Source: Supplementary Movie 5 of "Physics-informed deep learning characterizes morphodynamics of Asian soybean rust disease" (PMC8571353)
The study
The authors image the fungus Phakopsora pachyrhizi, which causes Asian soybean rust, germinating in vitro in a DMSO control or in different fungicides, and use machine learning and simple physical models to describe how its shape changes over time. On a leaf, spores grow germ tubes and then penetrate the plant using appressoria; here there is no plant.

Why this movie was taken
It is one of a small set of time-lapse videos, one condition each, used to check and motivate models built mainly from fixed, stained snapshots. Here the spores are in Compound X, a Syngenta research compound related to trifluoromethyloxadiazoles, at 1.1 mg/L (label in frame: TOU-951 1.1 ppm). The fungi are unstained, so the greyscale image shows whole spores and germ tubes with no fluorescent marker. Single field, JuLI Stage recorder, ×10 magnification, 20°C, one frame every 3 min, starting 60 min after mixing. The printed clock starts at 0 and reaches 16 h. Scale bar 250 µm.

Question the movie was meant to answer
How do the shapes of individual fungi change over time in the presence of this compound?

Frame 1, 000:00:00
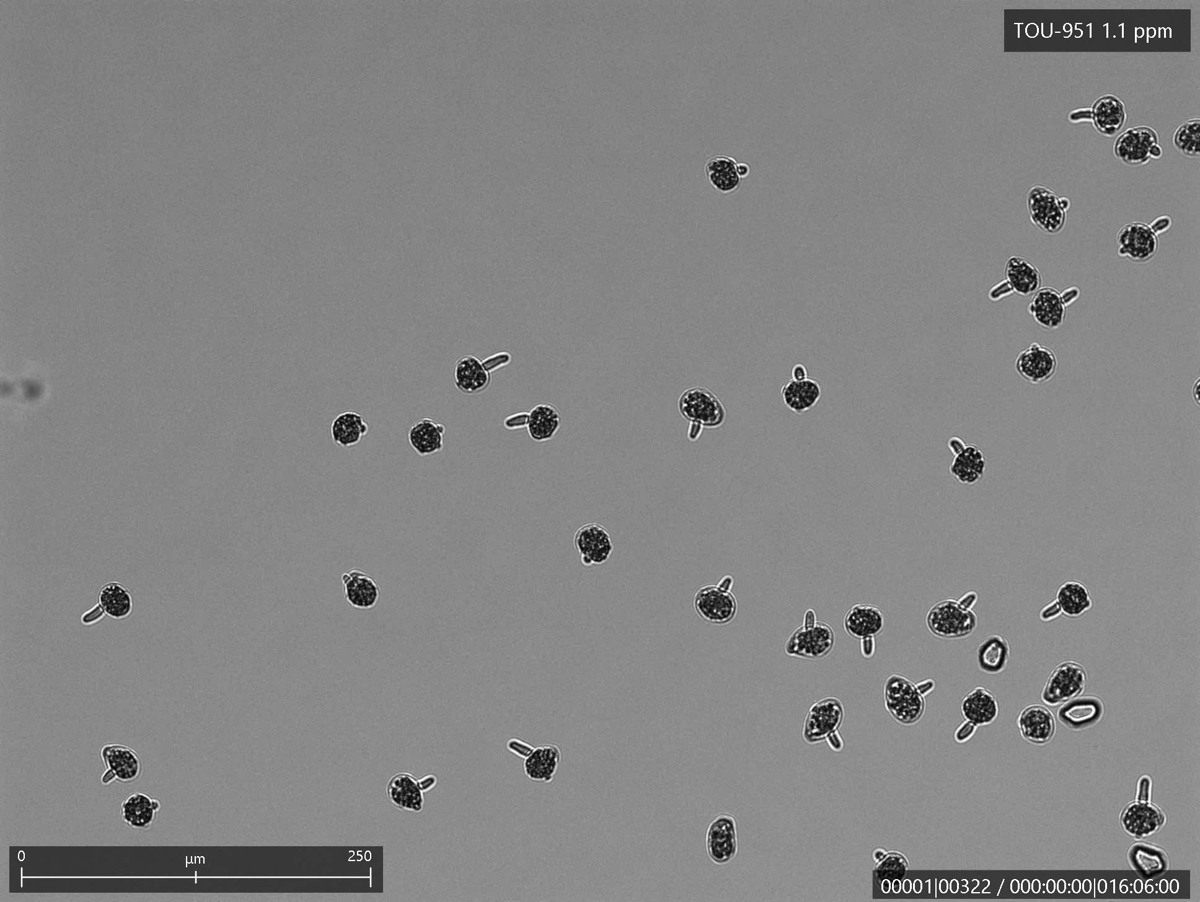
These are urediniospores of *Phakopsora pachyrhizi*, single-celled dispersal spores about 25 µm across, packed with granular cytoplasm that probably includes much of the lipid reserve. Once wet, a spore pushes a germ tube through its wall; turgor and polarised delivery of wall and membrane material to the tip then extend it, while cytoplasm moves from spore into tube. On a leaf, the tube soon swells into an appressorium that penetrates the epidermis directly. Here there is no host, so growth depends on stored reserves, and the movie asks how Compound X alters tube extension and shape. Related trifluoromethyloxadiazoles are reported to inhibit histone deacetylases, but shape alone cannot test that target.

After an hour in the compound, most spores have already germinated, so 1.1 mg/L has not blocked water uptake, wall breach or the setting up of a growth axis. Most carry a single straight, blunt tube, generally shorter than the spore is wide; others show only a small bud, and a few no outgrowth, so germination is not synchronous. The spore bodies remain densely filled, indicating that little cytoplasm has moved out. Three angular, clear-centred, thick-rimmed bodies without tubes are probably collapsed or non-viable spores. No appressoria are evident.

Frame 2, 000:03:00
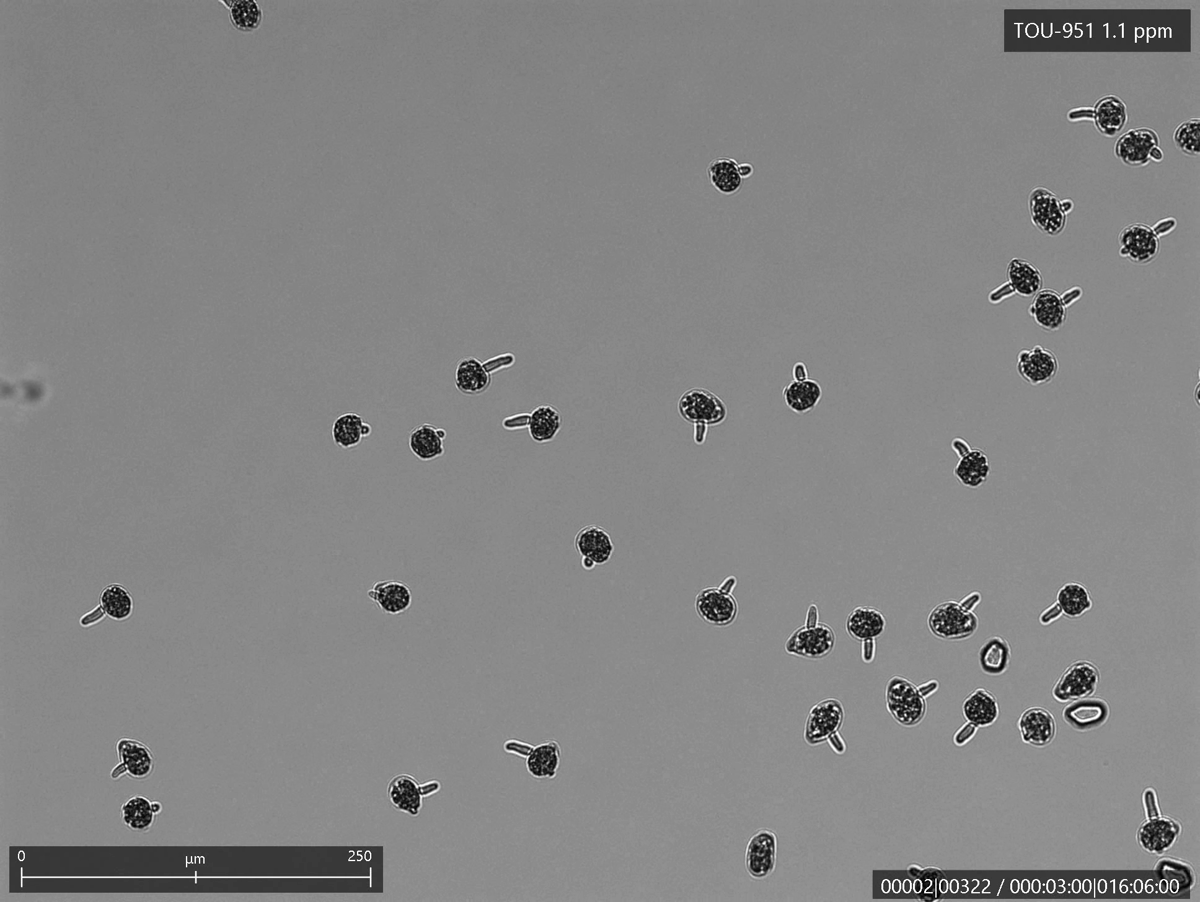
The spores are still in early outgrowth, and the compound has not stopped tip growth. Spores that had only a blister at the wall now carry a distinct rounded bud, and established tubes are longer by roughly 2–3 µm, or about 1 µm per minute. That estimate is rough because it sits near the resolution limit and rests on one interval. The tubes keep their width and blunt ends, which suggests that new wall and membrane are still being added mainly at the apex. Swelling under turgor alone would tend to widen them.

The spore bodies remain densely granular, as expected when so short a tube needs little of their cytoplasm. The few spores without outgrowth have not started, and the empty-looking bodies are unchanged.

Several spores have shifted or turned, one by about its own diameter, while most neighbours barely moved. Rust spores are not motile, so these are probably drifting in the medium, not yet firmly stuck down.

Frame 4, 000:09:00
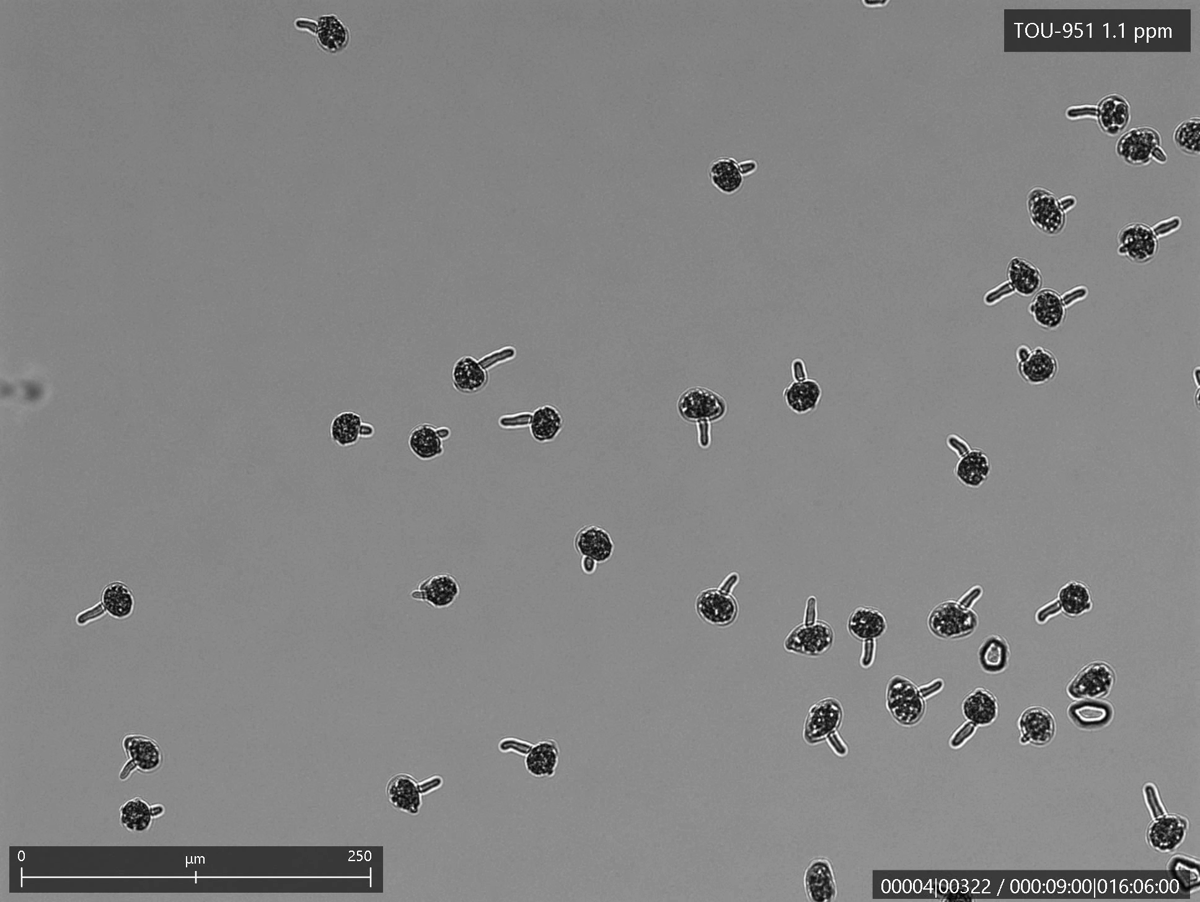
The germ tubes are still extending by tip growth, with no sign of arrest. Tubes and short buds alike have lengthened by roughly 4 µm in 6 minutes, or 0.6–0.8 µm per minute, a little below my first rough estimate. Former buds have become short cylinders, while longer tubes keep their width, so growth remains confined to the apex. A few longer tubes now curve slightly near the end, probably because the tip's site of wall delivery has shifted off axis. Such gentle bending need not be a compound effect.

Germination is still staggered: one spore among the crowded germlings, apparently without a tube before, now shows a small bud. Spore bodies remain full, and no tip has swollen into an appressorium.

Three spores have been carried some 35–65 µm, broadly in the same direction, and one is clearly germinated. This supports passive flow acting on unattached cells. Most other germlings hold position, so they are probably adhering to the surface.

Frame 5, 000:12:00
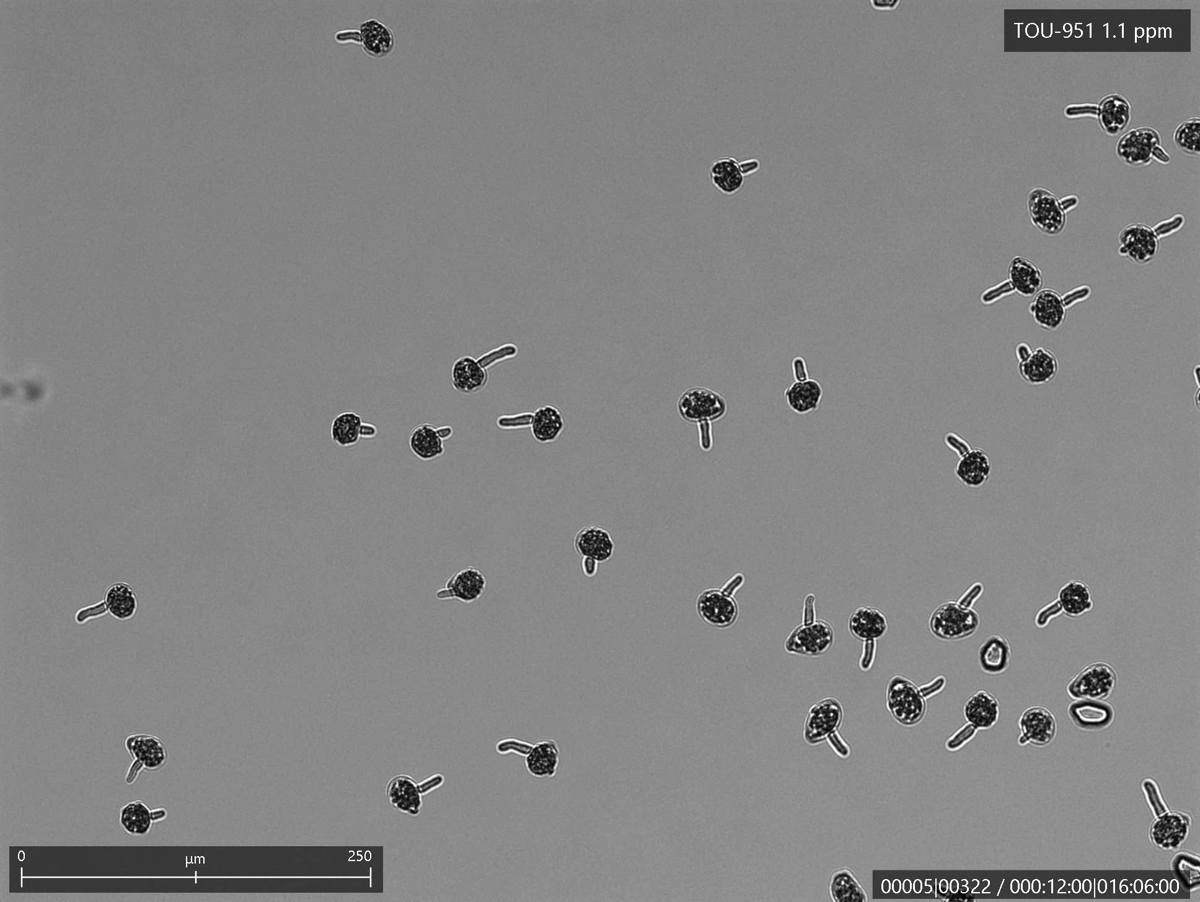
The germ tubes keep extending at their tips, with no sign yet that the compound is slowing them. Both short and longer tubes have gained roughly 2 µm in 3 minutes, in line with the 0.6–0.8 µm per minute of the last interval, although each step is only a few resolution units. Tube width and the blunt ends are unchanged, so wall delivery probably remains focused at the apex. The spores are still densely granular, and no tip has swollen into an appressorium. The ungerminated spore beside one of the empty-looking bodies still shows no tube.

Three spores have moved about 20–30 µm in the same direction, and two of them plainly carry tubes. Putting out a tube therefore does not by itself anchor the cell. In other rusts, secreted extracellular matrix glues spore and tube to the surface; these drifting cells have probably not made firm contact. One germling has shifted and turned only slightly, perhaps because it is loosely held, while most neighbours stay put.

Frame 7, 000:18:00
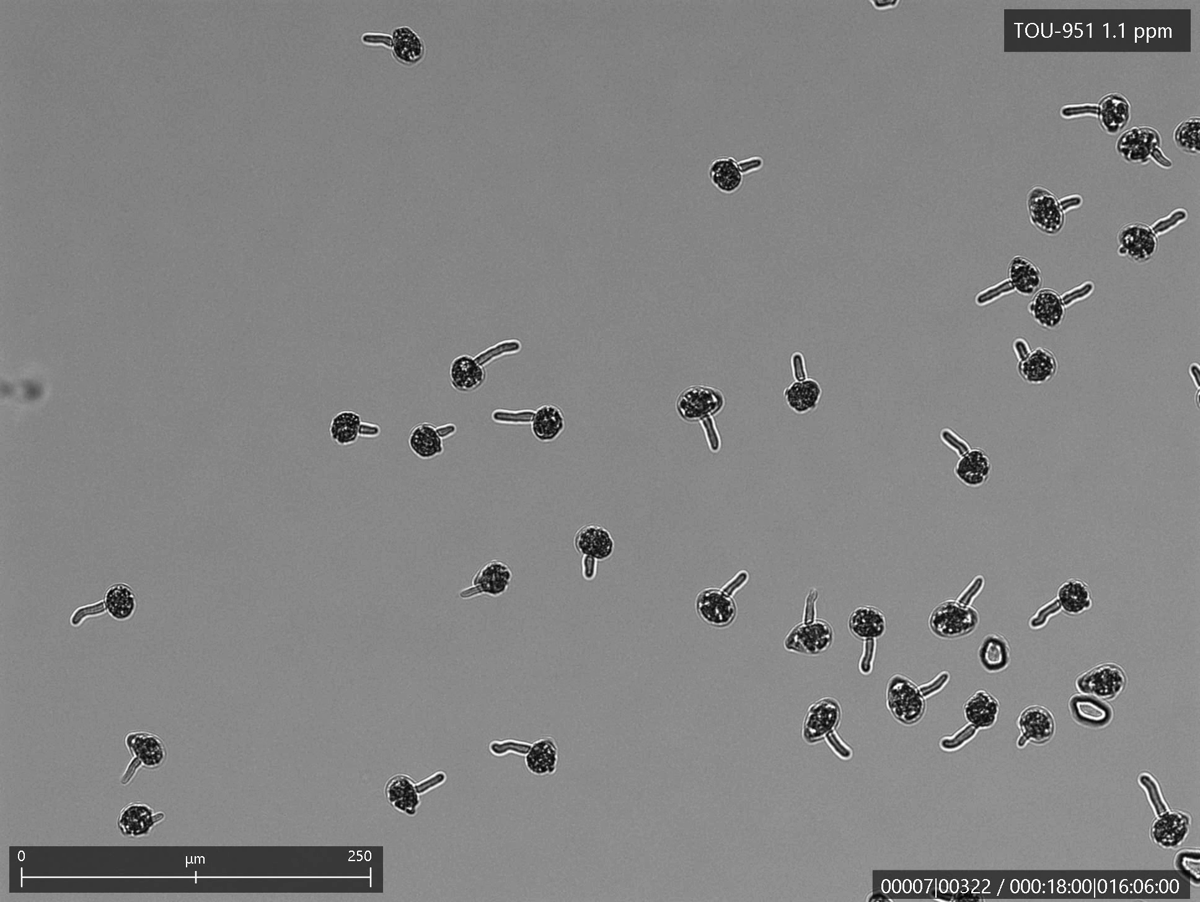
Tip growth continues without visible arrest under the compound. Longer tubes gain about 4–5 µm in 6 minutes, and the shortest nearer 3 µm, so the pace still fits 0.6–0.8 µm per minute. A few short germlings may be slower, but the difference is close to measurement error. Several tubes now undulate slightly behind rounded tips, as expected if the apical delivery site wanders while tube width stays controlled. Spore bodies remain densely granular, no appressorium-like swelling appears, and the ungerminated spore beside the empty-looking body still lacks a tube.

Two tubes look fainter because they have probably tilted out of focus; this is not evidence of emptying or shrinkage.

The three drifting cells move only about 18–25 µm, mostly in the first 3 minutes, and the uppermost germling then nearly stops. Their shared slowing suggests that flow in the medium is fading, although new adhesion could also help hold that germling.

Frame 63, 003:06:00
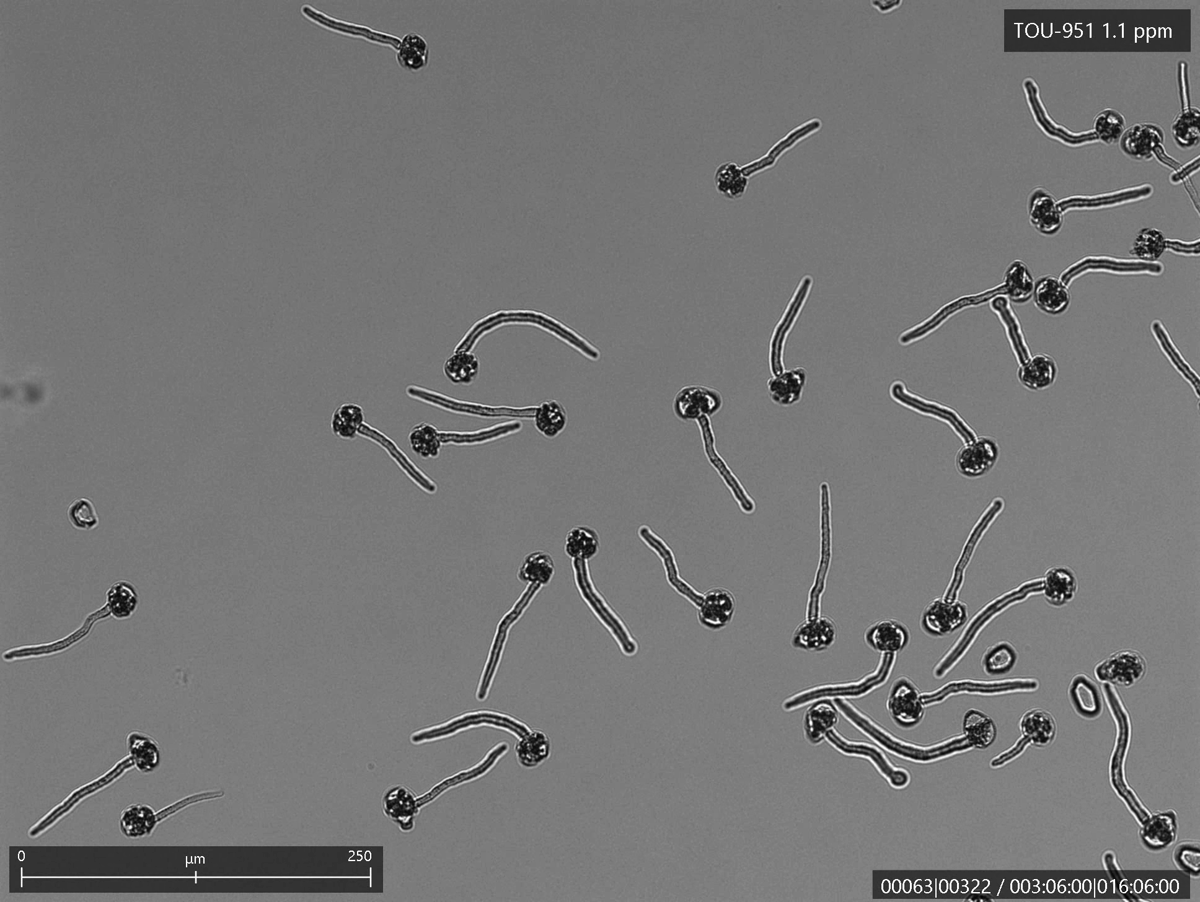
The germ tubes have gone from steady tip growth to near-complete arrest. Since 18 min most have gained about 45–80 µm, the shortest only about 20 µm, and the longest are now roughly 110 µm. Tubes kept up about 0.6–0.7 µm per minute until about 1:20, slowed between roughly 1:30 and 1:50, and by about 2 h most were within a few micrometres of their present length; only a few of the longest still creep. In the DMSO movie early lengths are similar, but tubes go on to a median near 110 µm, against about 70 µm here.

Tube width remains fairly uniform, so polarity held while they grew, and the bends record wandering of the apex. Since about 2:15 a few tips have rounded into knobs, perhaps residual isotropic wall expansion after polarised delivery failed, or an early, abortive appressorium.

Spore contents are coarser, with clear patches, as expected if cytoplasm has moved into the tubes and vacuoles have enlarged. Much dense material remains, so exhausted reserves probably did not stop growth. By this time most DMSO germlings, also without a host, have tip appressoria and many spores have emptied, so lack of a plant does not explain the arrest.

The spore beside the empty-looking body still has no visible tube.

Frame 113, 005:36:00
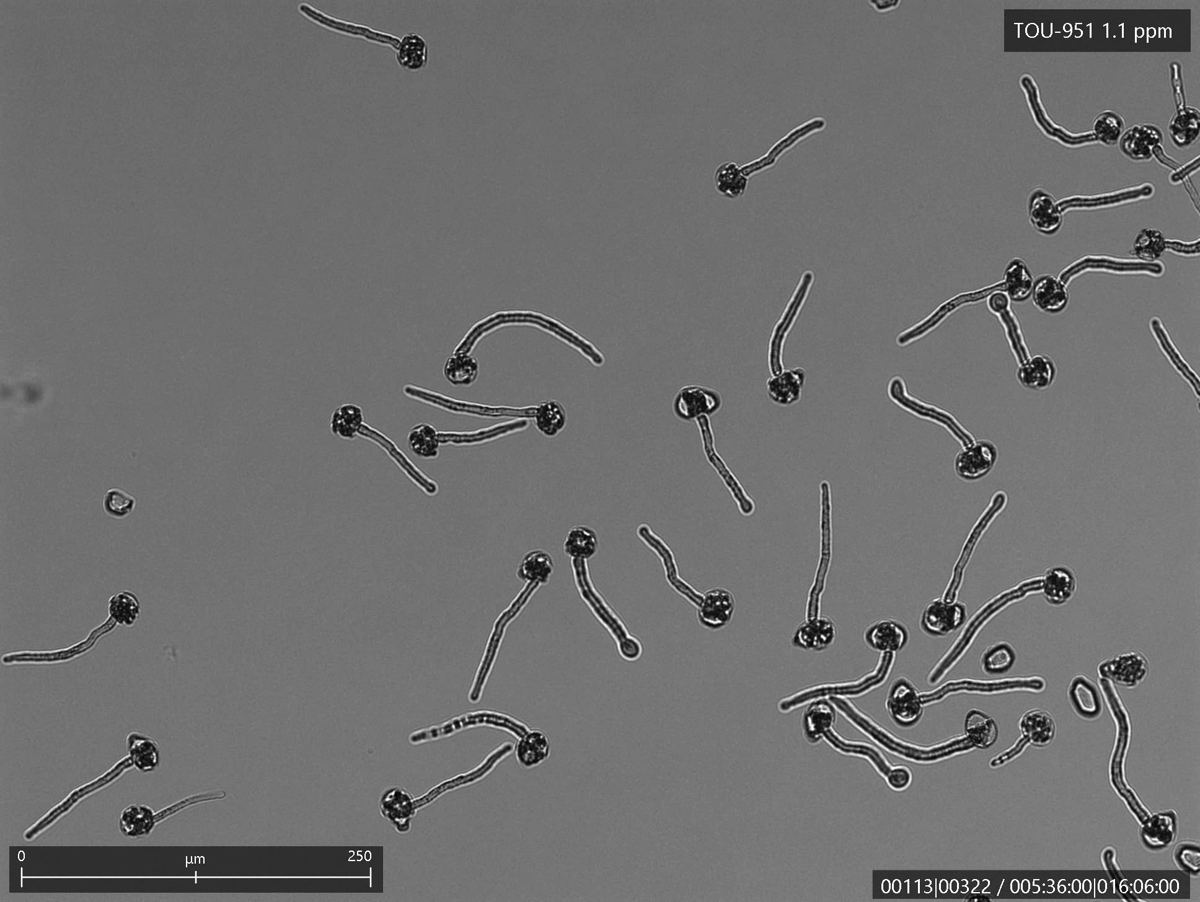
The germlings have almost stopped elongating, and the little growth left is widening some tips. Most tubes gained no more than about 6 µm in two and a half hours, roughly twenty times slower than early on, so the earlier near-arrest holds as a slow creep.

At least three tips now end in distinct round bulbs, clearly larger than the small knobs seen before. Wall expansion there has probably become isotropic as polarised delivery fails. Early appressorium formation remains possible, but the spores still hold dense contents that would largely move into a maturing appressorium.

A few tubes have lost their uniform filling. One curved germling and one very short one now show alternating dense and clear segments, a pattern that persists. Their cytoplasm has probably broken into plugs between large vacuoles or empty gaps, suggesting stress or dying cells, although septa cannot be excluded without a wall stain. Most neighbours remain continuously filled, so the decline is not synchronous.

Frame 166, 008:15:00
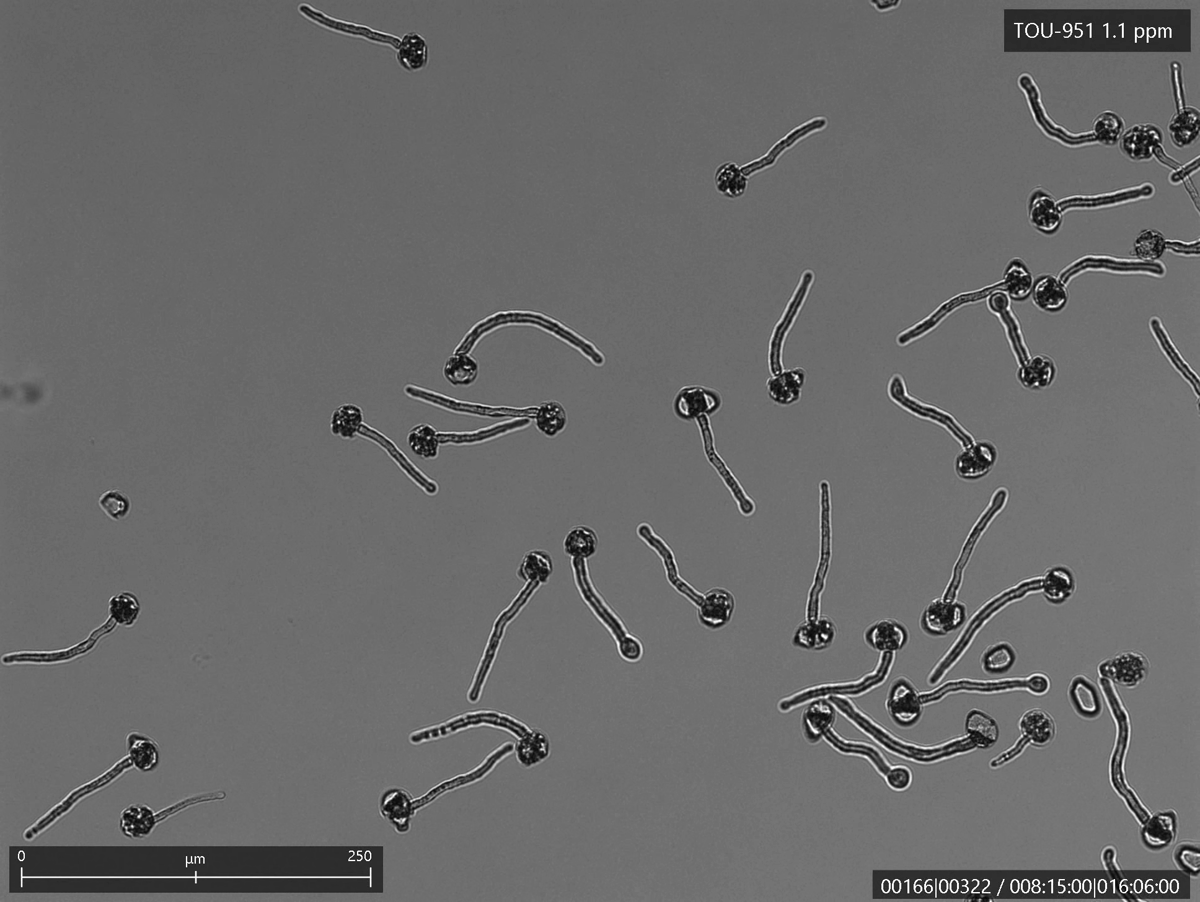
The germlings have now essentially stopped elongating, and the little wall expansion that remains is confined to a few apices. Most tips are where they were more than two and a half hours ago. One germling in the crowded group has gradually swollen its tip into a round bulb roughly 12 µm across, wider than its tube. A neighbour's tip has become club-shaped, advancing only about 3 µm. The older bulbs have barely enlarged in this interval, so each swelling seems slow, taking about two to three hours, but self-limiting.

Depolarised wall delivery and abortive appressorium formation both still fit. In the DMSO movie a tip rounds into an appressorium in under an hour, reaches roughly 20 µm and fills with granular cytoplasm as spore and tube empty. Here the spore behind the new bulb keeps much dense content, so the bulb has not received a large transfer of cytoplasm.

A few spores look paler, most clearly one in the lower crowded group with a long curved tube and no bulb. A clear compartment has spread through it, leaving dense granules mainly beside the tube; contents may be vacuolating, degrading or moving into the tube. The very short tube keeps its clear gaps, while the other plugged tube now shows them mainly near its tip.

